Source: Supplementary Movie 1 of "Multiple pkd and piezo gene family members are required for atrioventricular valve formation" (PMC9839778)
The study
The authors use zebrafish mutants to test whether candidate mechanosensor genes of the pkd and piezo families have a role in forming the atrioventricular (AV) valve, which lies between the heart's two chambers, the atrium and the ventricle. They film beating hearts in live fish and score the direction of blood movement through the AV canal.

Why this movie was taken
It is part of the wild-type baseline, one of a series at different ages. It shows a wild-type (WT) heart at 54 hours post-fertilization (hpf) in brightfield, with no fluorescent marker. It covers three cardiac cycles at 4.13 ms per frame; the printed clock runs from 0 to 1672.65 ms. Scale bar 50 µm. The paper's figures show hearts in ventral view, anterior up, ventricle left, atrium right; the movie itself does not label the chambers. The strip above the image is the authors' scoring of each cycle: green, anterograde (atrium to ventricle); red, retrograde (ventricle to atrium); blue, null (no movement between chambers). A black marker shows the current time.

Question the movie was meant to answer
In which direction, if any, does blood move between the chambers through each heartbeat at this age?

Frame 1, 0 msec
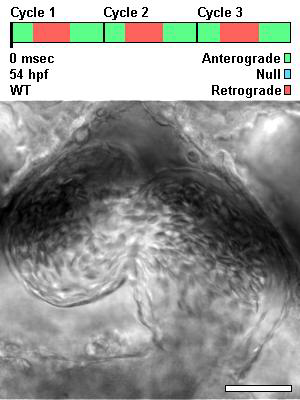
The two-chambered heart of a 54 hpf zebrafish is beating here before it has mature valve leaflets. Going by the paper's ventral orientation, the rounded chamber on the left is the ventricle and the broader one on the right is the atrium, joined by the AV canal at the inner notch where their walls meet. Each chamber is a contractile myocardial tube lined by endocardium, with cardiac jelly between them; the paired outlines of the atrial wall just below the notch probably mark these layers.

Normally the atrium contracts first and fills the ventricle, which then ejects blood into the outflow tract. In other zebrafish work, endocardial cells at the canal respond to this flow, including its reversals, by switching on valve genes such as *klf2a*. The movie sets the wild-type flow pattern against which loss of pkd or piezo mechanosensors can be judged.

At clock 0 the authors score anterograde flow. Unlabelled blood cells, seen as dense grain, fill the rounded ventricle and continue through the canal into the atrium, so the passage looks open and the ventricle is probably filling. One frame cannot show direction. The strip scores a reversal in every cycle and no null phase, suggesting that the canal never holds blood still.

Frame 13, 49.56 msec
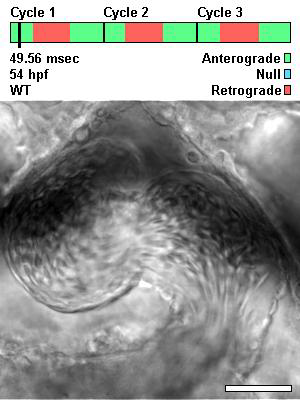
The atrium is contracting and driving blood out of both its ends: forward into a relaxed ventricle and back toward its inflow. Beginning slowly, the inner atrial wall below the notch shortens and swings roughly 25 µm into the chamber, while the opposite wall near the inflow end comes in about 7 µm. The ventricle bulges a little further at its lower wall, as expected if it is receiving blood.

Blood cells in the canal speed up toward the ventricle, to roughly 1.3 mm/s, which agrees with the authors' anterograde score and with the earlier guess that the ventricle was filling. Cells in the lower atrium turn the other way from about 10 ms and stream toward the inflow at about 1 mm/s. The long streaks there (blur from fast motion) therefore mark blood lost backward, and the flow divides within the atrium. No structure is seen closing the inflow, so contraction probably squeezes blood along whichever path lies open.

In zebrafish hearts, pacemaker cells at the venous pole start the beat (PMC3473062) and conduction slows at the AV canal, which probably explains why the ventricle has not yet contracted.

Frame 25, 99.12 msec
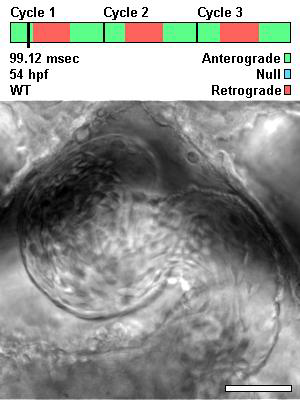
The atrium is finishing its contraction, sending its canal-side blood into the ventricle and its lower blood back out through the inflow. The atrial roof pulls about 10–15 µm away from the surrounding pericardial wall, and the part of the chamber next to the canal loses much of its blood-cell grain. Shortening of the atrial myocardium probably also drags the AV canal toward it, since the inner notch moves roughly 20 µm that way. The ventricle's far wall follows by only about 10 µm while its lower wall descends slightly, so the chamber is shifting and enlarging, not yet clearly contracting.

Streaking around the notch is strongest in the first half of this interval. By 99 ms the streaks there are shorter and ventricular cells are individually visible, so filling is slowing as the driving pressure presumably fades. The authors still score anterograde flow, with reversal about 35 ms away. Cells near the inflow keep moving out of the atrium, at about 0.7 mm/s falling to 0.4 mm/s, and collect there as dense grain. Atrial contraction at this age is thus only partly useful work, because the venous end also leaks.

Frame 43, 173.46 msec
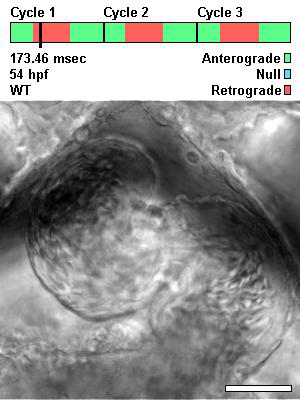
The atrium is relaxing and refilling from its inflow end, while flow through the AV canal has just reversed (scored from about 135 ms). Its outer wall moves back out by roughly 8–10 µm and its inner wall bows outward below the notch. Its canal-side roof, however, still sinks several micrometres, so relaxation appears to follow the same inflow-to-canal order as contraction.

Blood at the inflow turns round at about 105 ms, before the scored canal reversal. A dense group of cells then spreads from the lower atrium toward the canal, leaving a cell-poor gap ahead of it. These cells enter from the venous side and did not come from the ventricle, but the first of them are probably blood that the atrium had just pushed out.

The ventricle's far wall moves in about 7 µm, mostly before the reversal, while its lower wall stays put near the canal; strong ejection is not yet evident. Ventricular cells beside the canal now drift toward it at about 0.2 mm/s, which supports the retrograde score. Early ventricular tension and falling atrial pressure probably together drive this backflow through a canal that lacks leaflets to seal it.

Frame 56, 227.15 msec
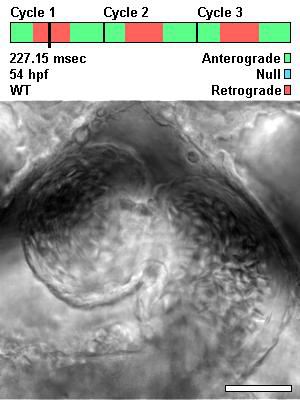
The ventricle is now clearly contracting while the atrium relaxes and refills, so the two chambers work in opposition midway through the scored reversal. The ventricle's lower wall rises about 9 µm and its roof drops about 5 µm. Its far wall shifts slightly outward instead of inward, so contraction is uneven or the whole chamber is moving.

The AV canal swings back roughly 17 µm toward the ventricle, probably pulled by ventricular shortening and freed by the lengthening atrial wall. The atrial roof, which lagged before, rises about 15 µm, completing the inflow-to-canal relaxation sequence. Blood cells rush up from the lower and outer atrium at up to 0.8 mm/s and fill most of the gap under the roof, though the canal mouth stays pale. By 227 ms this advance has almost stopped, so refilling from the venous side is ending.

Ventricular cells beside the canal move toward it at about 0.5 mm/s, so ventricular pressure is pushing blood back as well as, presumably, toward the outflow tract. The canal walls draw closer but leave a broad passage without leaflets. Ejection itself is not visible here.

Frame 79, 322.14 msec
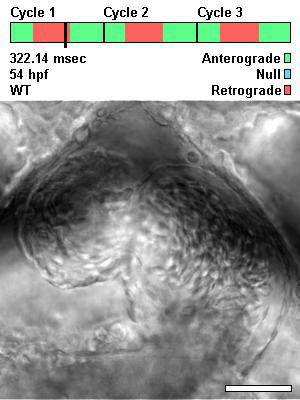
The ventricle completes most of its contraction and drives blood back so strongly that the flow in the atrium also reverses. From about 235 ms, cells just inside the atrium move away from the canal at 0.4–0.6 mm/s. Those in the lower atrium are pushed more than 20 µm back toward the inflow by about 330 ms. Venous refilling has therefore stopped, and the atrium's further expansion is probably fed from the ventricle. This is direct evidence for the retrograde flow the authors score.

The ventricle's lower wall rises about 15 µm in a fairly steady sweep. Its far wall edges about 3–4 µm outward and gains a second inner outline, probably because the shortening wall thickens or its layers separate.

Ventricular shortening pulls the lower lip of the AV canal roughly 20 µm toward the ventricle, drawing the atrial wall below it out straighter. At about 260–310 ms a faint band spans the canal from this lip to the roof. It is probably narrowed canal wall, partly out of focus, and not a seal, because blood keeps moving away on its atrial side. The canal mouth stays pale until about 270 ms, then fills with resolvable cells by 305 ms. All these movements slow as the scored switch to anterograde approaches.

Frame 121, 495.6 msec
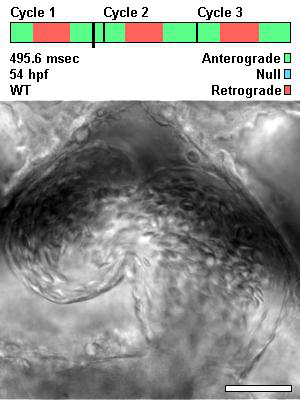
The ventricle is relaxing and filling while the atrium has yet to contract, so this anterograde phase (scored from about 350 ms) begins passively. The ventricle's lower wall descends about 11 µm and its far wall moves out about 10 µm, mostly by 440 ms. The atrial roof sinks only about 3 µm, and the inner atrial wall lengthens instead of shortening. The atrium therefore acts mainly as a conduit, with venous pressure and ventricular recoil probably driving flow; atrial contraction, as at clock 50, would then top up the filling.

The lower canal lip springs about 12 µm away from the ventricular floor, mostly by 351 ms, as ventricular tension falls. It becomes a rounded fold with a second line inside the atrial wall, probably endocardium over cardiac jelly, with no leaflet.

Blood cells blur and streak through the canal at about 380–440 ms, then sharpen by 467–496 ms, so inflow appears to slow as the ventricle fills.

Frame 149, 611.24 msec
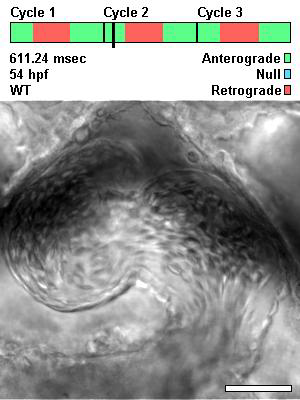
The atrium rests until the second cycle begins (about 557 ms), then contracts, adding the active top-up to ventricular filling while again losing blood backward. Until roughly 553 ms the atrial walls are nearly still, yet canal cells keep drifting toward the ventricle at about 0.2 mm/s. This weak forward flow fits the authors' anterograde score, with no standstill.

Contraction starts at the inflow end: the inner wall's lower end stirs by 574 ms, then swings about 15 µm into the chamber, mostly after that. The opposite wall comes in nearly 10 µm by 611 ms, while the atrial roof barely moves, matching the inflow-to-canal order of cycle 1. Cells streak forward through the canal by 590 ms. In the lower atrium, the drift toward the canal flips at about 565 ms and cells stream toward the inflow at up to 0.9 mm/s, as in cycle 1. The backward loss is therefore a repeated feature of atrial contraction, probably because nothing yet closes the venous end.

The ventricle's lower wall descends about 6 µm and the lower canal lip about 7–10 µm, so the ventricle accepts its share while still relaxed. The repeat gives a rate near 107 beats per minute, probably set by venous-pole pacemaker cells.

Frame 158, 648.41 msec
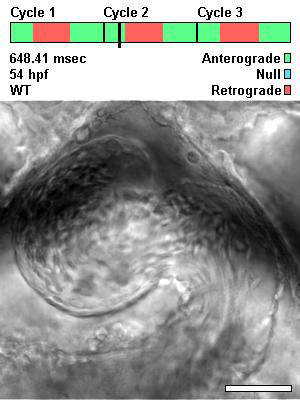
The atrium's contraction has moved from its inflow end to the canal side, nearly completing its active filling of the ventricle. The atrial roof pulls about 8–10 µm from the surrounding tissue, and the shortening wall draws the lower canal lip about 15–18 µm into the atrium, with the lip's atrial face steepening. Near the inflow, the outer wall already bows back out by up to 10 µm, mostly after 628 ms, so that end appears to relax while the canal side is still tightening.

Blood cells streak longest around the lip at about 624–636 ms. Those at the canal run into the ventricle, while those at the inflow keep leaving the atrium at 0.7–1 mm/s, and together these losses empty the lower atrium of cells. By 648 ms the canal streaks are shorter, suggesting that filling is slowing about 35 ms before the scored reversal.

The ventricle's far wall follows the canal by about 5–7 µm, while its lower wall drops about 4 µm and its roof domes slightly upward. This fits a filling chamber being pulled toward the atrium, much as in cycle 1, and the canal stays open throughout.

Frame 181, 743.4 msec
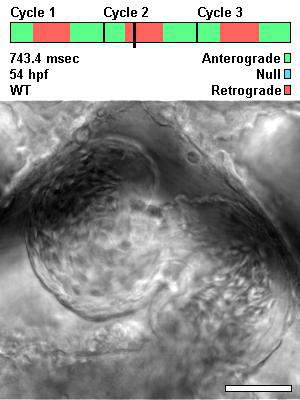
The heart repeats the cycle 1 handover: the atrium finishes its canal-side contraction, then relaxes and refills as ventricular tension begins to rise. The atrial roof near the canal drops about another 12 µm, mostly by 694 ms. Meanwhile, the outer wall moves out about 8 µm, and the inner wall bows out below the lip after about 710 ms, so relaxation again spreads from the inflow while the canal side lags.

Streaks in the canal fade by 681 ms, just before the scored reversal (about 683 ms). Blood leaving through the inflow turns round at about 675 ms, then advances through the lower and outer atrium, so this refill begins with blood the atrium has just expelled. Ventricular cells beside the canal turn toward it at about 690 ms and drift at 0.2–0.3 mm/s, in agreement with the score. The canal side of the atrium is still cell-poor at 743 ms, so early backflow probably carries few cells.

The ventricle's far wall moves in about 8 µm but its lower wall does not rise near the canal, so strong ejection has not begun. The canal lips draw closer, the lower one rounding into a double-outlined fold, probably endocardium over cardiac jelly. Without meeting, they cannot stop reversal.

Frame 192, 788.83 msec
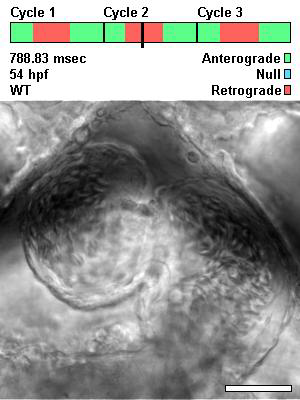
The ventricle has begun its main contraction while the atrium fills, the same opposition as mid-reversal in cycle 1. The ventricle's lower wall rises about 8 µm and its roof drops about 4 µm, yet the far wall edges slightly outward again. Because this repeats, the outward shift probably belongs to the beat itself, as uneven shortening or a small displacement of the whole chamber.

The relaxing atrium completes its inflow-to-canal sequence: its lagging roof rises about 13 µm, while ventricular shortening pulls the lower canal lip and adjoining atrial wall toward the ventricle by 10–15 µm. Blood cells sweep up from the lower and outer atrium at up to 0.8 mm/s and fill most of the empty space under the roof by about 770 ms, so they come mainly from the venous side. By 789 ms this sweep has nearly stopped.

The canal mouth stays pale, with cells too blurred to follow. On its ventricular side, however, cells accelerate toward the canal from about 0.4 mm/s to nearly 1 mm/s. That movement supports the authors' retrograde score independently of the venous refill. The lips remain apart.

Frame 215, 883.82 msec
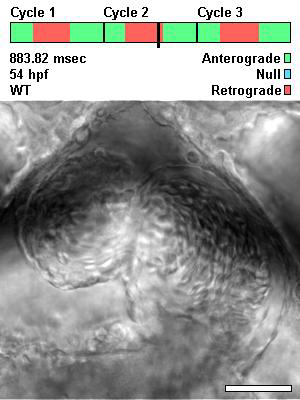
The ventricle completes most of its main contraction, and its backflow again turns the blood in the atrium around, with reversal scored until about 908 ms. From about 800 ms, cells in the canal-side atrium move away from the canal at 0.4–0.6 mm/s. Cells in the lower atrium are pushed about 20 µm back toward the inflow. As in cycle 1, venous refilling has stopped and the ventricle is now the probable source of the atrium's added volume.

The ventricle's lower wall rises steadily by about 15 µm, and its roof also sinks. The far wall again drifts outward by a few micrometres, which supports uneven shortening or whole-heart displacement as a regular part of the beat. Ventricular shortening pulls the lower canal lip some 15–20 µm toward the ventricle and flattens its rounded fold by about 834 ms. Blood cells fill the pale canal-side atrium by about 867–884 ms, while cells along the ventricular floor streak beside the canal.

The faint band seen in cycle 1 spans the canal again from about 815 ms. It is probably the narrowed canal wall partly out of focus. Apposed cushions are possible, but blood still flows away on its atrial side, so it does not seal the canal.

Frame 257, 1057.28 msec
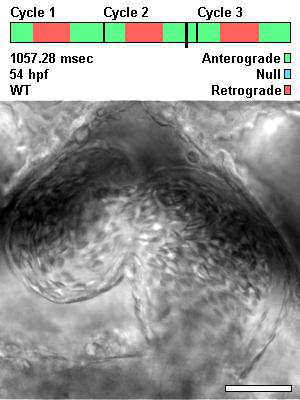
The ventricle relaxes and fills passively while the atrium again acts as a conduit, repeating the early filling of cycle 1. Flow is scored anterograde from about 908 ms, yet the ventricular walls have barely moved by 913 ms. The lower wall then descends about 11 µm and the far wall moves out about 10 µm, mostly by 1000 ms. The inner atrial wall lengthens and the atrial roof sinks only slightly, so ventricular recoil and venous pressure, not atrial contraction, probably drive this flow.

As ventricular tension falls, the lower canal lip springs back into a rounded, double-outlined fold between about 913 and 941 ms. The band across the canal persists at 913 ms and disappears with this recoil. It is therefore probably endocardium or wall squeezed into the canal by contraction; brief contact remains possible, though no null phase is scored.

Blood cells streak through the open canal at about 999–1028 ms, then sharpen by 1057 ms as inflow slows before the next atrial beat.

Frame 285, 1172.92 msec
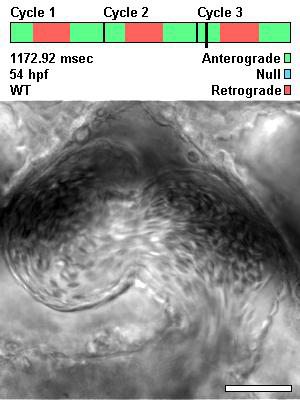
The atrium rests, then fires its third beat on schedule and again empties in both directions, topping up a relaxed ventricle while losing blood to the inflow. Until about 1115 ms the chamber walls barely move and individual cells in the canal drift toward the ventricle at about 0.2 mm/s, so passive filling is slow but does not stop, as the anterograde score implies.

Contraction again starts at the inflow end. The lower end of the inner atrial wall stirs by 1136 ms, then swings about 15–18 µm into the chamber, mostly after 1152 ms, as the opposite wall comes in about 7 µm and the roof hardly moves. This onset follows that of cycle 2 by roughly 560 ms, supporting a steady pacemaker.

Blood cells streak forward through the canal by 1152 ms. In the lower atrium, flow turns at about 1130 ms, and cells along the shortening inner wall stream toward the inflow at roughly 1 mm/s by 1167 ms, while those in the outer atrium remain distinct. The same backward loss in all three beats suggests that the venous end has no working valve at this age.

The ventricle's lower wall descends about 6 µm and the canal lip about 10 µm, fitting continued filling.

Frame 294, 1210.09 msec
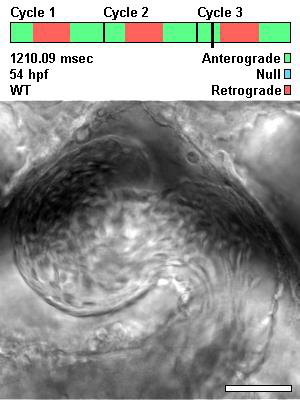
The atrium's third contraction spreads from the inflow to the canal side and delivers most of its active filling to a still-relaxed ventricle, while its inflow end keeps leaking. The shortening atrial wall draws the lower canal lip about 18 µm into the atrium, and the roof sinks roughly 8 µm. The outer wall near the inflow already bows out by about 7 µm, so that end is again probably relaxing while the canal side tightens.

Blood cells race around the lip as long streaks at about 1181–1189 ms, leaving the lower atrium cell-poor. Streaks over the lip shorten by 1210 ms, suggesting that filling is fading about 40 ms before the scored reversal. The dark material gathering near the inflow by 1206 ms is still moving away from the canal at about 0.8 mm/s. It is therefore mainly blood pushed backward by the contraction, not the next venous return.

The ventricle's far wall follows the canal by about 8 µm as its floor drops about 4 µm, and its cells lose their sharp outlines, probably stirred by the incoming blood. The canal stays open.

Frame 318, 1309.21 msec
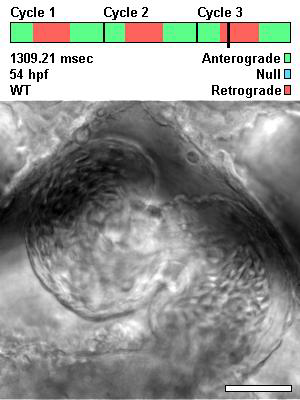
The heart makes its third handover from atrial emptying to atrial refilling, and canal flow is scored as reversing from about 1250 ms. The atrium's canal-side roof sinks about 12 µm, mostly before the reversal. Meanwhile, the outer wall moves out about 9 µm, and the inner wall bows out below the lip after about 1260 ms, again relaxing from the inflow end.

The dark material near the inflow resolves into individual blood cells by about 1227–1243 ms as its outward movement slows. It turns round at about 1240 ms and advances through the lower and outer atrium. Blood expelled by the atrium is thus drawn back in as the wall relaxes, probably followed by fresh venous blood. A cell-poor zone remains under the roof, so early backflow from the ventricle probably carries few cells.

The ventricle's far wall moves in about 8 µm, mostly before the reversal, yet its floor does not rise near the canal. Its cells are nearly still at about 1250 ms, then move toward the canal at about 0.2 mm/s, probably because rising ventricular tension meets falling atrial pressure. The lower canal lip rounds into a fold but leaves a wide passage, with no leaflet to block reversal.

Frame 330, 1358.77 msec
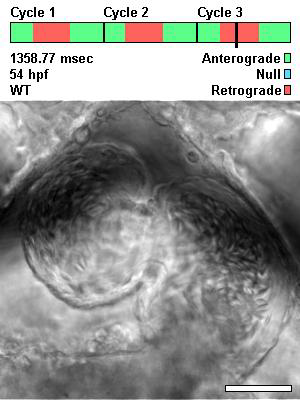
The ventricle is now in its main contraction while the atrium refills, the same midway-reversal state reached in cycles 1 and 2. The ventricle's floor rises about 9 µm and its roof drops about 5 µm, while the far wall edges 2–3 µm outward for a third time, so that shift is clearly a regular part of the beat.

Ventricular shortening draws the lower canal lip about 13 µm toward the ventricle and pulls the adjoining atrial wall with it. The lip keeps its shape as it travels: a thin arc caps a greyer core, which fits endocardium over cardiac jelly, though brightfield cannot identify either.

The lagging atrial roof rises about 15 µm, and blood cells from the lower and outer atrium fill most of the space beneath it by about 1342 ms, so the venous side is their main source until this refill slows near 1359 ms. The canal mouth stays pale, with few trackable cells. On its ventricular side, though, cells move toward the canal at about 0.7 mm/s, which supports the backward direction the authors score. The lips remain roughly 40 µm apart, leaving nothing to block reversal.

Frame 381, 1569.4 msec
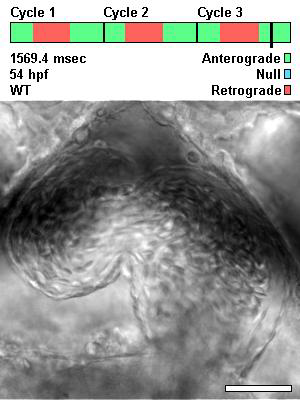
The ventricle finishes contracting, pushing blood back through the atrium for a third time, then relaxes and refills passively. From about 1365 to 1470 ms, cells near the canal move away from it, and those in the lower atrium shift more than 20 µm toward the inflow, so the backflow reaches the venous end. The ventricle's floor rises about 15 µm by 1462 ms, descends about 10 µm by 1569 ms, and its far wall moves out about 10 µm overall, mostly from 1429 ms. The lower canal lip swings over 20 µm toward the ventricle, farthest near 1499 ms, while the atrial wall below it straightens.

The faint band seen in both earlier cycles again spans the canal at about 1396–1429 ms and fades as the ventricle relaxes. It probably marks endocardium or wall squeezed inward at peak contraction, and does not seal, since blood still leaves its atrial side.

Atrial cells sharpen by 1462–1499 ms as flow slows and turns, then streak over the lip toward the ventricle at 1536–1569 ms, with the atrium again acting as a conduit. Backflow thus occupies about 40% of each beat with no scored pause, a repeatedly reversing flow that canal endocardium could sense before leaflets exist.

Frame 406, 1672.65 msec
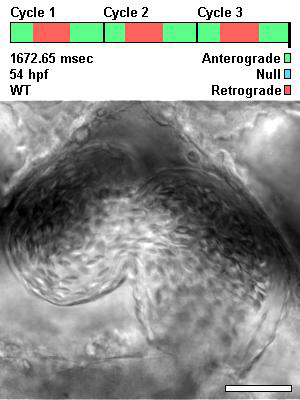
The ventricle finishes its passive filling while the atrium rests, and the movie ends just as a fourth atrial beat is due. The ventricle's floor descends about 5 µm and its far wall moves out 1–2 µm. The lower canal lip drifts about 5 µm toward the atrium as the relaxed ventricle expands. The inner atrial wall stays long and its lower end does not swing inward, so recoil and venous pressure probably still drive the flow.

Blood cells streak over the lip until about 1602 ms, then become resolvable in the canal and ventricle by about 1640 ms, so inflow decays to a drift. Canal cells still advance toward the ventricle at about 0.2 mm/s, so the flow has not stopped, as the anterograde score states.

Across three beats of about 560 ms each, this wild-type canal shows one repeating pattern: passive filling, active atrial filling with loss through the inflow, then one long reversal that carries blood back across the atrium. That is the oscillating flow any pkd or piezo mechanosensor here would experience.

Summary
This 54 hpf heart pumps with two chambers that contract in turn, joined by an AV canal without visible leaflets. Each beat lasts about 560 ms (near 107 per minute) and repeats almost unchanged three times. The atrium contracts first, from the inflow end toward the canal (about 0–100, 565–650 and 1130–1210 ms). It drives canal-side blood into the relaxed ventricle and, at the same time, lower atrial blood back out through the inflow at roughly 1 mm/s. It then relaxes in the same order and draws blood back in from the venous side. Canal flow is scored as reversing at about 135, 683 and 1250 ms. The ventricle's main contraction becomes clear later in each reversal, as its floor rises and pulls the lower canal lip toward it. From about 235, 800 and 1365 ms its backflow also turns the blood in the atrium around, pushing cells about 20–25 µm toward the inflow. Flow is scored forward again from about 350, 908 and 1481 ms, when the ventricle fills passively through a resting atrium, probably by recoil and venous pressure. This inflow slows to a drift before the next atrial beat. Ejection into the outflow tract was never directly visible.

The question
The movie answers the question clearly, and cell movements largely agree with the authors' score. Blood moves forward for about 60% of each beat and backward for about 40% (roughly 135–350, 683–908 and 1250–1481 ms), with no null phase. The backward share is close to the 35 ± 7% reported for control embryos (PMC2773122). Forward flow shows as canal cells moving into the ventricle during passive filling and atrial contraction. Early backflow shows as ventricular cells moving toward the canal while the atrium refills mainly from the venous side. Late backflow shows as atrial cells moving away from the canal. The fastest canal cells in mid-reversal stay too blurred to follow singly. Before each new atrial beat, canal cells still drift forward at about 0.2 mm/s, so no standstill is seen there.

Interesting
1. Reversal is scored before the ventricular floor visibly rises near the canal, and blood at the inflow turns back into the atrium at about the same time or slightly earlier. Falling atrial pressure could start the backflow before ventricular pressure sustains it. The order repeats in three beats, but the cause is uncertain. Calcium imaging of both chambers with tracked fluorescent blood cells would separate these.

2. The atrium leaks at both ends: blood leaves through the inflow when the atrium contracts, and again when ventricular backflow arrives. Inflow endocardium therefore also feels reversing flow, though whether it responds is a guess. Imaging *klf2a* reporters at the inflow and the canal of the same fish would show whether reversal alone is enough.

3. The lower canal lip swings roughly 35–40 µm each beat, pulled by each chamber in turn, so canal cells may sense stretch as well as shear. The movement is certain; its signalling role is a guess. Removing red cells (*gata1* knockdown) lowers viscosity but also raises the backward share of the beat, with valves mostly normal (PMC2773122), so it is not a clean test. Comparing endocardial calcium in hearts matched for backflow but differing in wall motion would help.

4. A faint band spans the canal during strong contraction in all three cycles (about 260–310, 815–905 and 1385–1455 ms) and fades as the ventricle relaxes. It may be squeezed endocardium over cardiac jelly, an early step toward closure, or merely out-of-focus wall. It does not seal, since blood keeps leaving its atrial side. High-speed light-sheet imaging of labelled endocardium would show whether the walls touch.

